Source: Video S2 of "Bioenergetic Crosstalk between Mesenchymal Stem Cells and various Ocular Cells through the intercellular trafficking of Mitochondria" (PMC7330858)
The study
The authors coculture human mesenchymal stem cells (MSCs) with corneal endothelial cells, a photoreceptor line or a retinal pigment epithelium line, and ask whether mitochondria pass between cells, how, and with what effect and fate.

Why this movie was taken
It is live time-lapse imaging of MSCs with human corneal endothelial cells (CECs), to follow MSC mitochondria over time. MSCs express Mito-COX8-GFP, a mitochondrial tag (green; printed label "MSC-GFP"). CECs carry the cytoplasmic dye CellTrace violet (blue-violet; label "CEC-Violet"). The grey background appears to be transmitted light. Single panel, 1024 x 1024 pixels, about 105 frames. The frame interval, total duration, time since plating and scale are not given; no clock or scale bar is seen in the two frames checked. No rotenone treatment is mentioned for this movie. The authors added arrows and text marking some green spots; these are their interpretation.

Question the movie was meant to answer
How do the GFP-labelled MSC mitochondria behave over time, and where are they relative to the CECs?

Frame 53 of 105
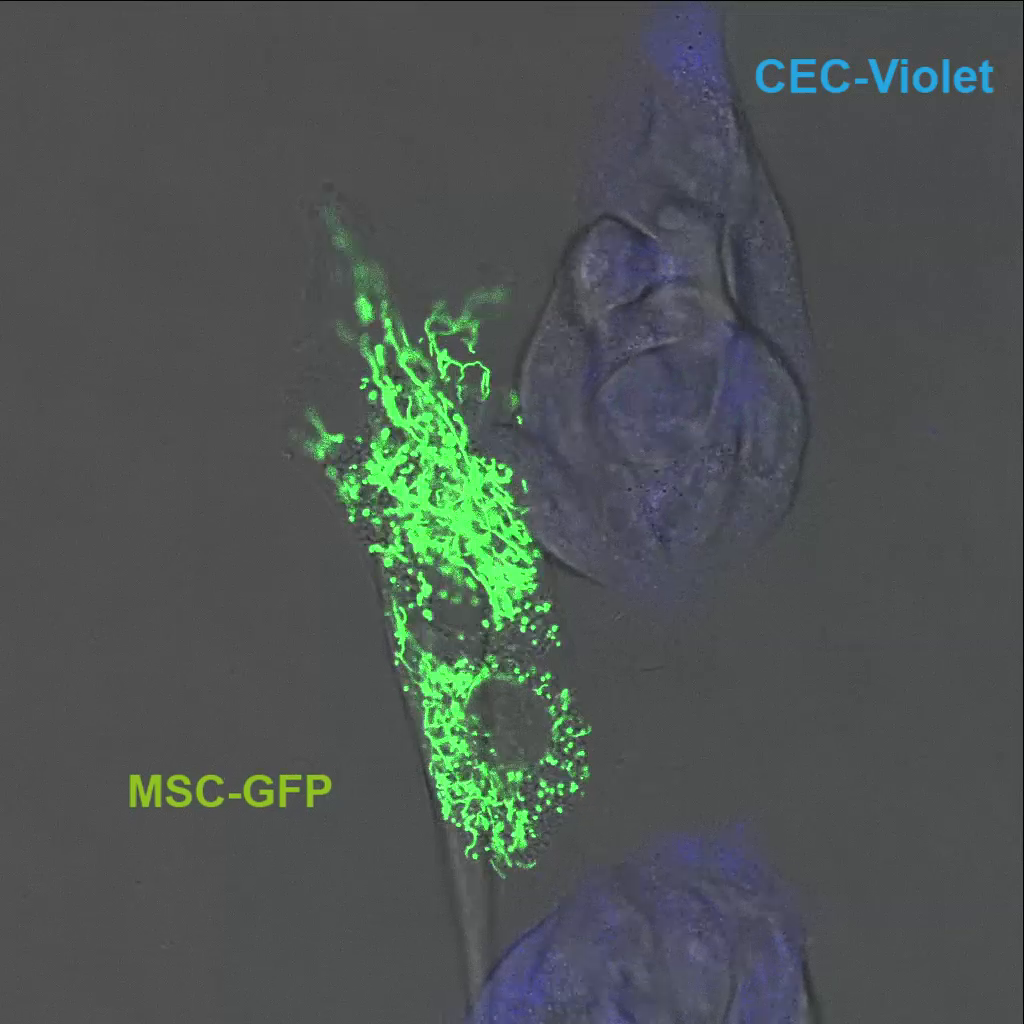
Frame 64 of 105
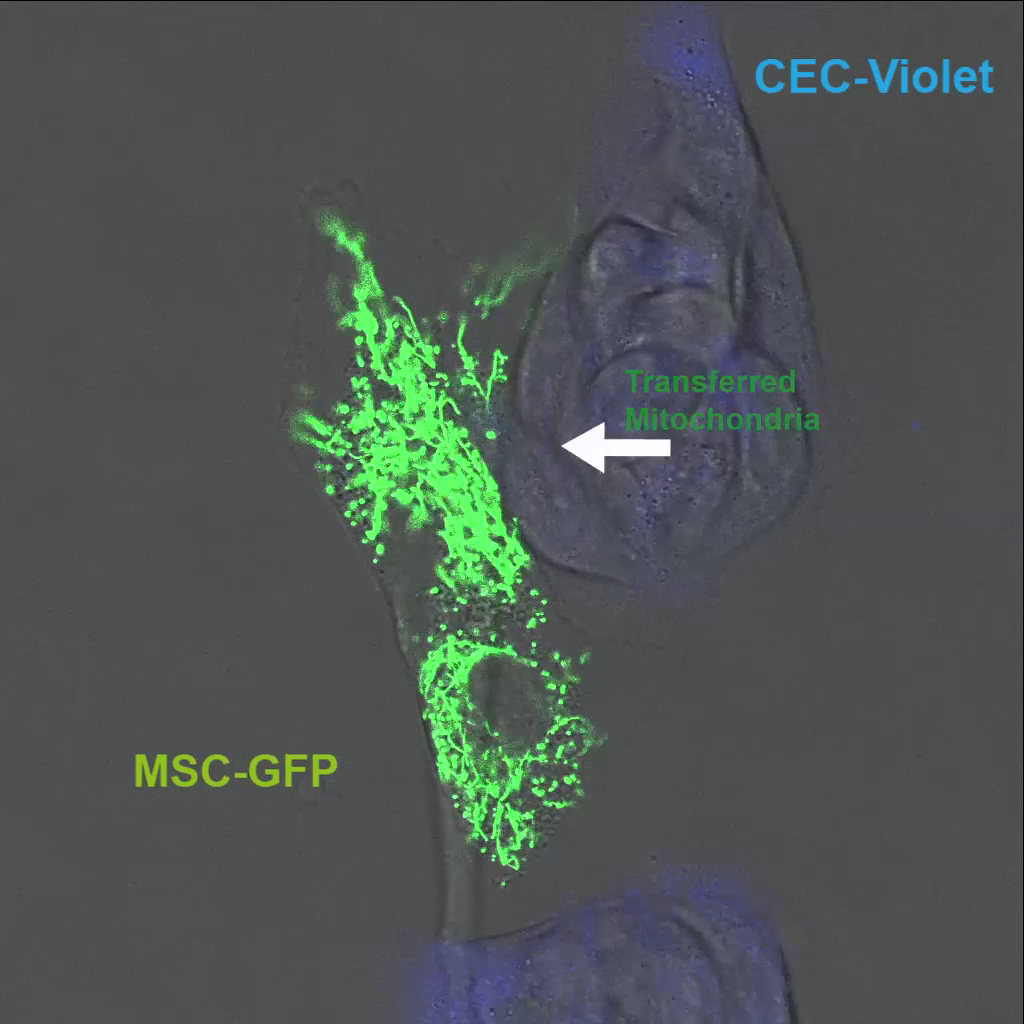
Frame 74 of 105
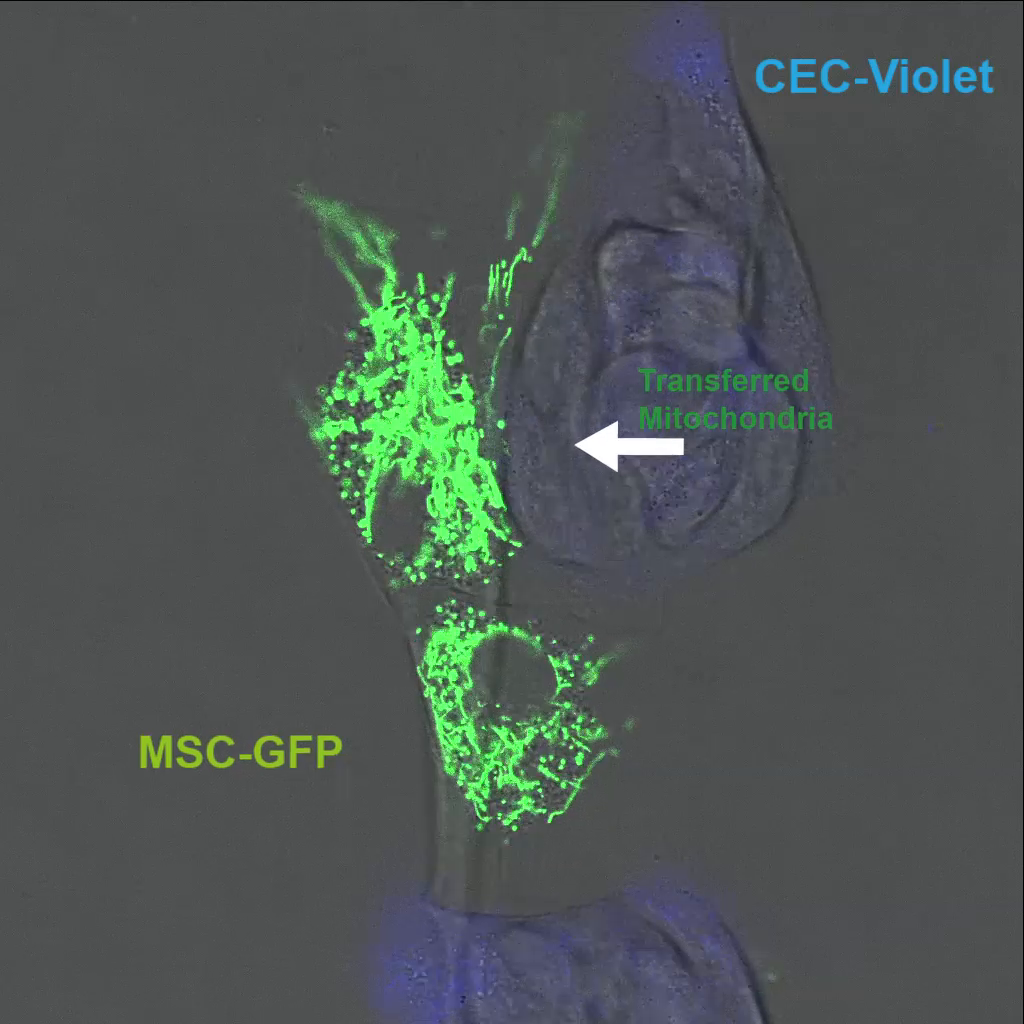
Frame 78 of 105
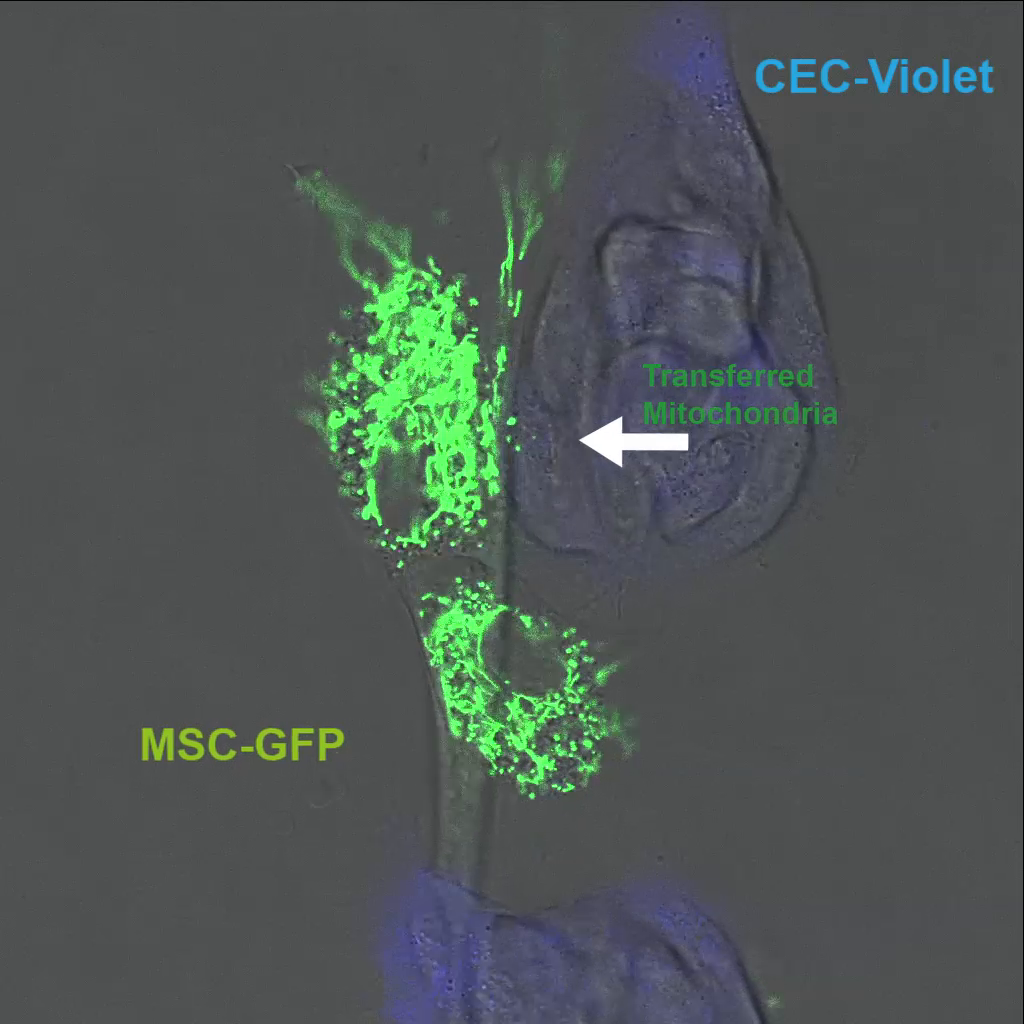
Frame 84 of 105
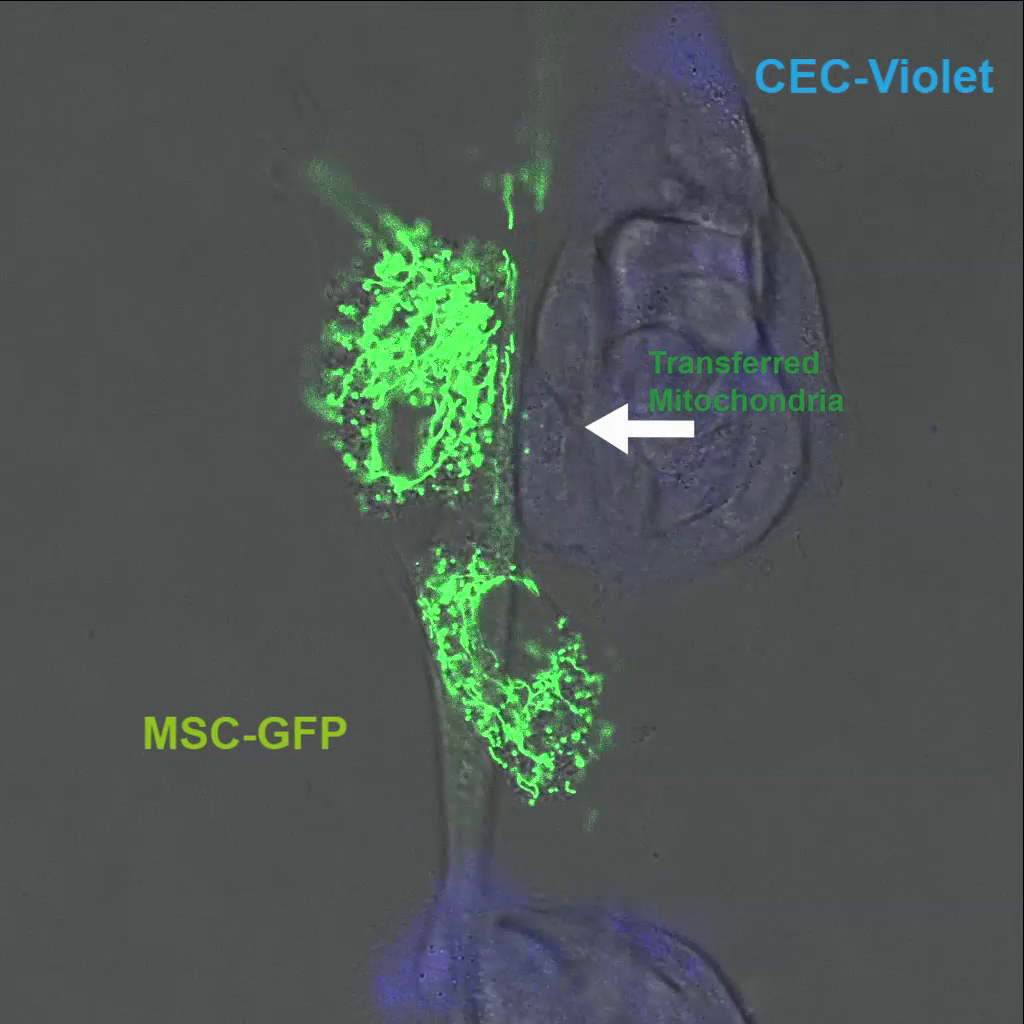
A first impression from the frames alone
The marked punctum stays in line with the tip of an MSC tubule, with faint haze between them, until about frames 74-78. Frames: a forked tubule points at the punctum at 63-66, and around 69-74 the lowest tubule tapers toward it through a faint haze; the gap and border are clear only by 74-78. This leaves open that the punctum was still connected to the MSC through a thin out-of-focus link well after it first appeared, so separation could be later than the 53-60 window given in the summary. The haze could equally be an unrelated blurred tubule.

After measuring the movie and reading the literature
Green speck lines up with donor cell's mitochondria
In one movie, one green mitochondrial speck at the edge of a corneal cell lies below the tip of a donor-cell mitochondrion, with a faint glow between them, for nine frames, but such glow is common beyond other tips, so the movie cannot show that the two were still joined.

First, what is missing: whether this punctum was physically joined to the MSC needs z-stacks, a membrane label or bleaching, and none can be had from this file. What follows is one punctum in one movie.

A mesenchymal stem cell (MSC) slides along the edge of a corneal endothelial cell (CEC), where the authors mark a green punctum as a transferred mitochondrion. The first reader saw it stay in line with an MSC tubule tip through faint haze, and asked whether it was still connected.

The alignment is real. In 9 of 9 frames 63-71 a haze ridge lies within 6 pixels of the punctum's line. The clear tubule tip stays 32-38 pixels away through frame 70, and the dimmest part of the ridge stays above CEC background. The end needs correcting: in 9 of 9 frames 72-80 the main ridge lies 11-18 pixels to the left, so alignment is lost at 71-73, not 74-78.

Whether the haze is a link is untested. A strand remains beside the punctum after alignment ends, where sharp MSC mitochondria later lie. Haze lies beyond 78 of 208 other tips, although this one is stronger than most. The punctum has CEC-like violet around it from the start, and its vertical travel resembles the CEC's. The step-by-step agreement with the tip is weak and threshold-dependent. I favour a separate punctum on the CEC margin with an MSC strand passing along the same border.

Several measurements go against that. The haze narrows and brightens toward frame 71. The punctum's horizontal travel (+42) is closer to the tubule field (+45) than to the CEC (+22 to +26). Relative to the CEC it drifts up and left in frames 60-70, jumps 6.6 pixels at 70-71, then stops drifting vertically, as release of a tether might look. That jump falls on a compression refresh; two other refreshes gave only 1.4 and about 4.1 pixels. But the companion puncta did not share the downward jump, it still moves sideways afterward, and registration is imperfect.

The paper says mitochondria stream toward CECs here and that the mode was not apparent. Its fixed images show nanotubes holding mitochondria. Nothing I opened times this separation, and the other movies cannot test it. Contact-dependent transfer from MSCs is known. What is left as new is only a possible late release of one punctum.

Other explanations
1. Thin residual link lasting to about frames 70-72 (25%). For: ridge above background in 9 of 9 aligned frames and brightest in 70-71; alignment ends as vertical drift ends; 6.6 px jump against 1.4 and 4.1 px at the other refreshes. Against: 78 of 208 other tips have haze; step correlation is weak and threshold-dependent; companions did not jump with it; jump falls on a refresh; one event, one plane.
2. Punctum still inside an MSC flap overlapping the CEC until about frame 72 (10%). For: haze around it; x motion close to the tubule field. Against: violet ring from frame 57-58 and later stay with the CEC. Projected violet cannot exclude overlap, and bleed of compressed colour cannot be excluded because blue just above the punctum (14-26) often exceeds the CEC.
3. Compression or display effect as the whole explanation (5%). For: blocky haze, saturated green, refresh at 70-71. Against: haze spans many frames on both sides of refreshes.
4. Punctum on a retraction fibre (migrasome-like): not separable from rival 1 without a membrane label.

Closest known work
Nearest: PMC7330858 (source; passages, three figures and supplement text opened): same cells and label, fixed nanotubes carrying mitochondria. Left as new: only a possible time course of separation for one punctum, which is untested.
PMC5260876 (passages opened): MSC to corneal epithelial cells, Mito-GFP and Violet, contact needed, nanotubes, time-lapse assay in Methods; no severing time in the passages returned.
PMC8307863 (passages opened): stromal cell to myeloma, transfer within 1 h at tight adhesion, argued nanotube-independent, partial fusion proposed; different cells, no residual-link timing seen.
PMC10299354 (passages opened): contact and non-contact routes compared; no single-organelle timing seen.
PMC9786993, PMC11473597 (abstract openings only): migrasomes on retraction fibres, some carrying damaged mitochondria.
No match for delayed separation in the searches made, which does not prove absence.

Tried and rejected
Raw motion correlation: all structures share x jitter (r about 0.75-0.84), so not a test. CEC-frame tip tracking: depends on threshold. CEC edge patch: match 0.3-0.6 and at the search limit in early frames; the larger patch was used, though it also weakens (0.3 at frame 60, 0.4 at 83). Origin from the tubule retracting along the CEC edge in frames 46-56: last pieces near x=515-518 in frame 56, punctum near x=485 in frame 57, no continuous track. First motion script failed. No deconvolution: data are clipped, compressed and single-plane.

